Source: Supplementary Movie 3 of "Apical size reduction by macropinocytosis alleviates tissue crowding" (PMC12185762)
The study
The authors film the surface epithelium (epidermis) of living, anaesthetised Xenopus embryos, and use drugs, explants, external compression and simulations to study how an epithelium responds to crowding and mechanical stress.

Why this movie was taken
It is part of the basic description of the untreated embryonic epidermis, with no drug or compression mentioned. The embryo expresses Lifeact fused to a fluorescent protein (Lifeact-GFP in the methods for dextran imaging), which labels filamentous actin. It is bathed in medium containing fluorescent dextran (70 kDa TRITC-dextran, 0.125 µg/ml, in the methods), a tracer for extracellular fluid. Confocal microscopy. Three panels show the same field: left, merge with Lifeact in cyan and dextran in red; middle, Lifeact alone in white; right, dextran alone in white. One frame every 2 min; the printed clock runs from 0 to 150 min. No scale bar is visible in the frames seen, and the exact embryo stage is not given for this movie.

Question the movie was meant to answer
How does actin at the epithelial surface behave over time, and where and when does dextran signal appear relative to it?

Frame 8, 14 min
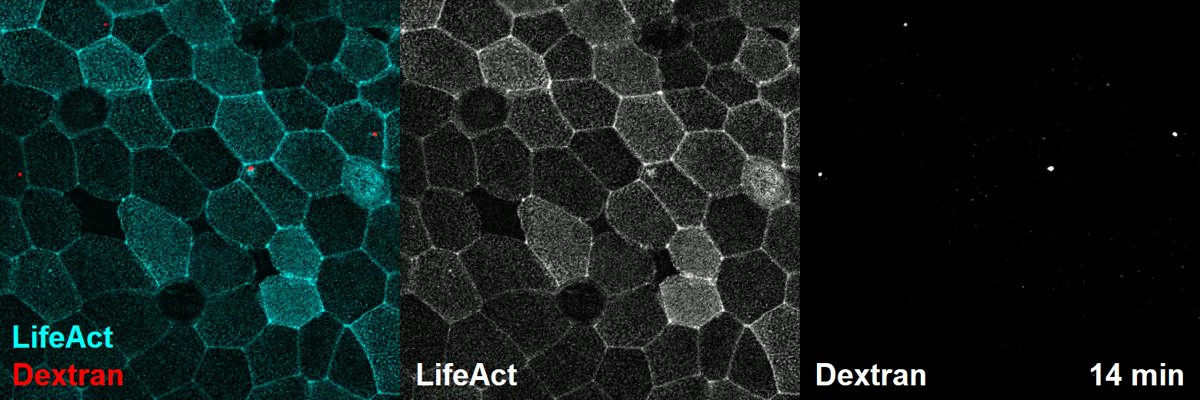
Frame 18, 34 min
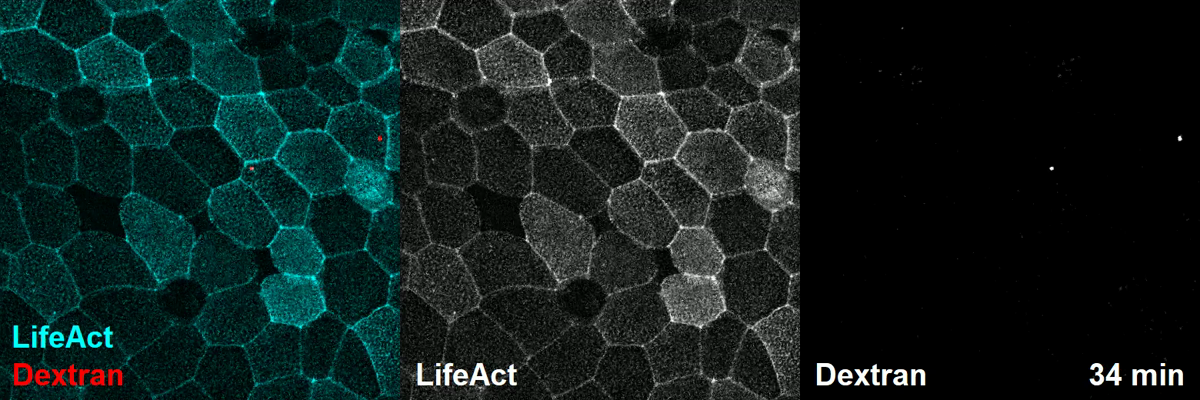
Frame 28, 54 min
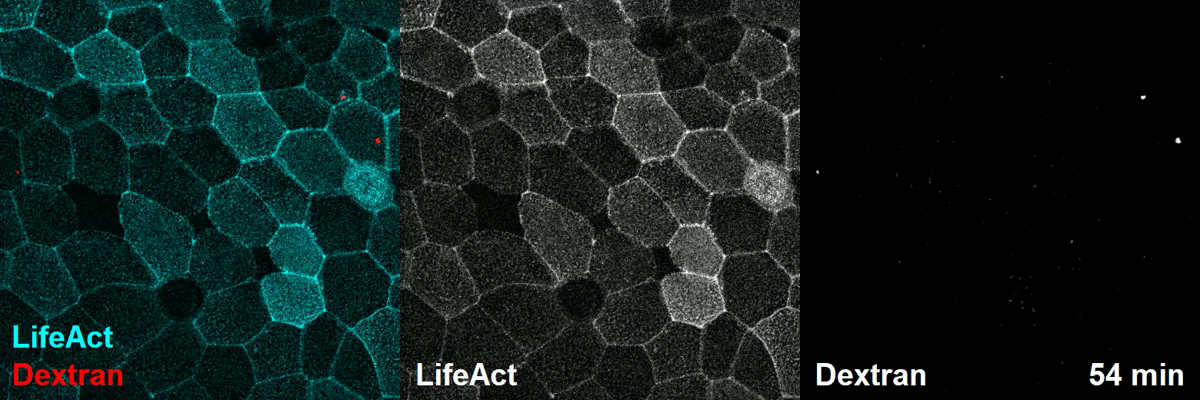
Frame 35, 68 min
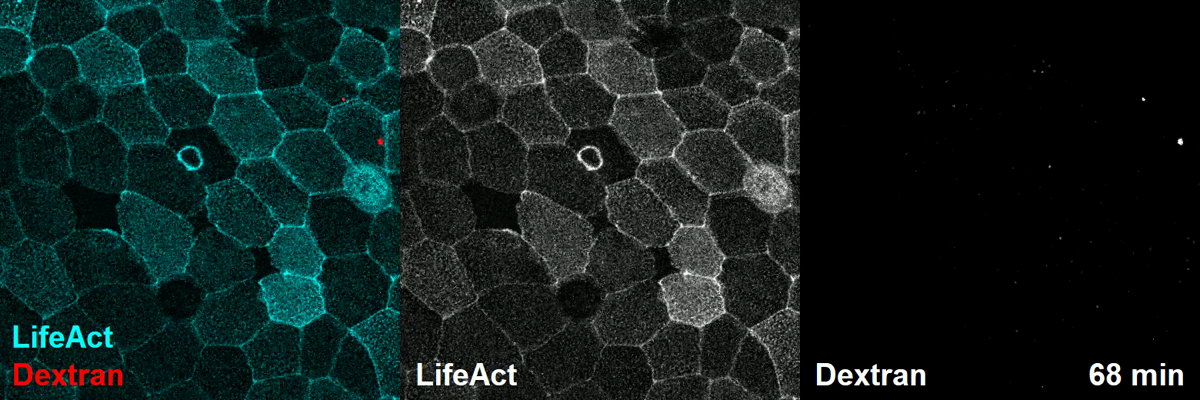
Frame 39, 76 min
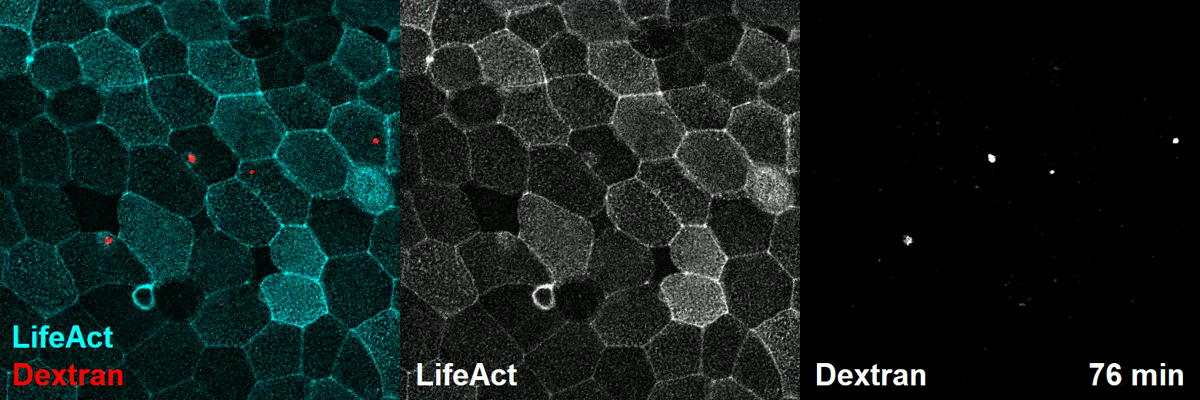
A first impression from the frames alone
The whole apical cortex dims while one local cup closes. Seen, with intensities from the earlier notes: the mesh of the event cell falls by roughly a quarter while its ring is bright, then recovers, and neighbours do not follow. The third cell at 68 min and the ninth at 120 min look visibly dark around the ring. Inference: a limited pool of actin or nucleators may be shared between cortex and cup, so one cup could weaken the cortex and inhibit a second cup in the same cell. A brief dip of the apex below focus could also dim it.

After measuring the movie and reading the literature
Actin cups darken the whole host cell surface
In 12 of 13 events in one movie, when a frog embryo skin cell built an actin ring to gulp fluid, the actin label over the rest of that cell's surface fell to about half for a few minutes and mostly recovered, while neighbours on average stayed unchanged.

Not tested, and needed: no usable membrane marker, depth-summed actin or nucleator reporter exists in these movies. So the dimming is shown, its cause is not.

Surface cells of the embryo form actin rings that close and swallow fluid. The first reader noted that the mesh over the rest of the event cell dims while its ring is bright. That holds in 12 of 13 events. I followed 58 regions and measured mesh away from junctions and rings. In 11 events the host was automatically the most dimmed of about 40 cells; a twelfth, whose label merged two cells, dimmed when re-measured by hand; the thirteenth lies at the edge. On average the host falls to 0.52 of baseline two frames (4 min) after the ring appears and is back to 0.89 by four frames, while neighbours average about 1.0. A few hosts stay near 0.9. The loss is flat with distance on average, but 3 of 8 cells lose more far from the ring.

It repeats in 3 of 5 movies. In Movie 1, 12 of 13 hosts fall below the fifth percentile of other regions. In Movie 2 the network of one cell thins as the ring thickens and is rebuilt by 15-16 min, although one of three host regions barely changes. In Movie 4 one host drops by over a third. Movie 7 gave no clear answer, and its DMSO panel was flat in the region measured.

Is it F-actin? Defocus is the main doubt: host junctions dim 18%, and in Movie 2 a neighbour loses filament contrast. Against it, active myosin in Movie 4's host does not fall as Lifeact does, although it drifts upward across the field. Titration of the probe is less likely, since ring gain does not follow expression and about two phalloidin-stained hosts look dark by eye. I put real F-actin loss at about 60%.

Why is open. A shared actin or nucleator pool fits, and so does signalling that dismantles cortex. Ring gain is 1.4-3.2 times mesh loss in plane, so the balance does not close, but clipping and one plane make it unreadable. No host fired twice, so inhibition of a second cup is untestable.

The paper pictures dark hosts (Figs 1a, 1b, 3a) without discussing them in the passages read. The nearest paper opened models cortical loss inside circular dorsal ruffles (PMC5481797). What remains new is loss outside the ring, over the host apex, in a living epithelium.

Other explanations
1. Apex moves out of focus (0.25 as main cause). For: host junction band falls to 0.82; in Movie 2 the host's left junction peak falls from about 115 to 80 and a neighbour's filament contrast from about 7 to 4.4-5.7, so some defocus is likely there. Against: that neighbour's mean stays near 21-23; in Movie 4, one event, host Lifeact falls 20.3 to 11.6 while active myosin goes 28.3, 28.1, 25.0 and in a second host region rises 23.8, 31.4, 33.7. Weakness: myosin rises across the field, so the first region does fall relative to neighbours. Movie 7 sections too noisy.

2. The ring soaks up free Lifeact, with no actin loss (0.1-0.15). For: dimmer cells dip more (rho 0.71), but this vanishes with a 4-level background shift. Against: ring gain does not follow expression (rho 0.10; clipping weakens this); phalloidin by eye.

3. Cell-wide signalling dismantles or relaxes cortex, no competition (0.3, within real loss). Same images; not separable here.

4. Mesh pulled toward the cup. Not excluded: the mean radial profile is flat, but 3 of 8 cells lose more far from the ring.

5. Bleaching, gain or display scaling: excluded by unchanged neighbours.

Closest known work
Nearest paper opened: PMC5481797, circular dorsal ruffles in cultured cells. Same: ring actin grows at the expense of cortical actin and stress fibres in a mass-conserving model. Differs: its depletion lies inside the ring, behind the front; here the dimming is measured outside the ring over the host apex in a living epithelium. What is left as new is that location, extent and setting, not the principle.
Not opened, abstract or opening only: PMC6586355 (actin networks on beads compete for a limited pool); PMC7148320 (dense networks deplete monomers and partners); PMC7616836 and PMC7614961 (Dictyostelium cups).
Four searches found no report of whole-apex dimming in epithelial macropinocytosis; this is a limited search.

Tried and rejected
Automatic watershed over-split cells; replaced by hand seeds. E2 label merged two cells; re-measured by hand after the fact.
Measurements against or not supporting: E12 only rank 2; Movie 1 event at (210,69) showed no dip (1.01), possibly a wrong host; Movie 2 'host_top' region barely dips (about 21-25 before, 20.2 at minimum); Movie 7 DMSO left region flat; junctions dim 18%; 3 of 8 radial profiles not flat; ring gain unrelated to expression.
Dip depth versus expression rejected as evidence (depends on background). Movie 2 'bottom_nbR' overlaps the clock text and was ignored. Inhibition of a second cup: untestable, 13 events in 13 hosts.

